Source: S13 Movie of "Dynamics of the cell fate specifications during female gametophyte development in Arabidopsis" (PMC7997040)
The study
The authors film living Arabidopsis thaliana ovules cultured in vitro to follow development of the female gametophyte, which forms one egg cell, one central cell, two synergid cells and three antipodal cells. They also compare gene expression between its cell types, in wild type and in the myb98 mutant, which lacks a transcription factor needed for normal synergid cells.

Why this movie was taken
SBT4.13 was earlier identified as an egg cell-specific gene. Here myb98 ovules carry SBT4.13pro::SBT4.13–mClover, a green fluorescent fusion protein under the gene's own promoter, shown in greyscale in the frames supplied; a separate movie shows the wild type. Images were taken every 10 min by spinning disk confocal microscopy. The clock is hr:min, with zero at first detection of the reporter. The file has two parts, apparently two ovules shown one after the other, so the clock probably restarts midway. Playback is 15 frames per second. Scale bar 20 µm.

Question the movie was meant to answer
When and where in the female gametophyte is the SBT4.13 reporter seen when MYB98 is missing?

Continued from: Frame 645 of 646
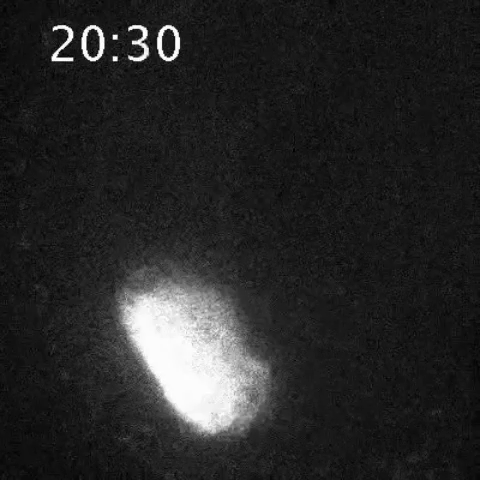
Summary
In the Arabidopsis embryo sac, the egg cell and two synergids form the egg apparatus at the micropylar end, the antipodals lie at the chalazal end, and the central cell lies between. MYB98 normally drives synergid gene expression. These myb98 ovules report where the egg-cell gene SBT4.13 is active.

In the first ovule, only weak background, probably maternal autofluorescence, was visible until about −01:40. A micropylar haze then rose steadily, and by 00:50 reporter filled egg and synergid positions together. The egg led from about 01:10 and clearly by 02:10. The synergids kept gaining until both reached the display limit by about 08:10, and both stayed bright to 14:00. Antipodal signal began at about 00:20–01:00 and later condensed into a bright spot.

In the second ovule, the probable egg cell came on first, from −00:30 to 00:10. The synergid side followed from about 00:40, was cell-shaped by 02:30, passed the egg's brightest rim by about 06:10 and was largely saturated at 20:30. The egg signal faded or left focus by 14:10. The central cell showed no detectable reporter in either ovule.

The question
Without MYB98, the reporter appears in the egg cell and in synergid-positioned cells, and in one of two ovules also in the antipodals. The first ovule shows this after the faint start by frames 139–151, with all three sites labelled by frame 227 and persisting to frame 323. The second shows egg-first expression at frame 415, synergid signal at frame 493 and strong accumulation through frame 645. The title cards name the same two patterns.

The study's wild-type film gives the contrast: reporter appears only in the egg cell from onset to 17:50, with no visible synergid signal and at most a trace at the chalazal end. Its egg signal peaks around 8–9 hours and then falls. Extra synergid expression is therefore the clear difference, though one wild-type ovule is a small control.

The movie answers where and when clearly for the egg and the synergid side. It cannot show whether both synergids respond in the second ovule, how often antipodals do, or when transcription begins or ends. The chalazal end of the second sac is not clearly in view, so its lack of antipodal signal is weak evidence.

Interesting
First, the antipodals accumulate reporter in one ovule. This could mean that egg-gene repression sometimes weakens at the chalazal end too, perhaps indirectly, since MYB98 is best known in synergids. The signal is clear, but its frequency and cause are unknown. Many wild-type and myb98 ovules could be scored with an antipodal marker and a second egg marker.

Second, the synergid side starts later than the egg in the second ovule, then rises smoothly, roughly doubling every hour and a half until about 07:30. There is no abrupt switch, so the same program may simply begin later, perhaps when MYB98-dependent repression would normally act. I am fairly sure of the timing, but not of the cause. A nuclear-localized SBT4.13 promoter reporter, filmed with a synergid marker, would separate local transcription from protein transfer.

Third, the second ovule's synergid side repeatedly shows a nucleus-like spot and a chalazal pocket, so synergid polarity may survive egg-gene activation. In the first ovule, a bright chalazal cell with a round void might instead be a synergid with egg-like organization. I have low to moderate confidence, because the hollows are unlabelled and focus changes. Nuclear, vacuolar and plasma-membrane markers in three dimensions would test this.

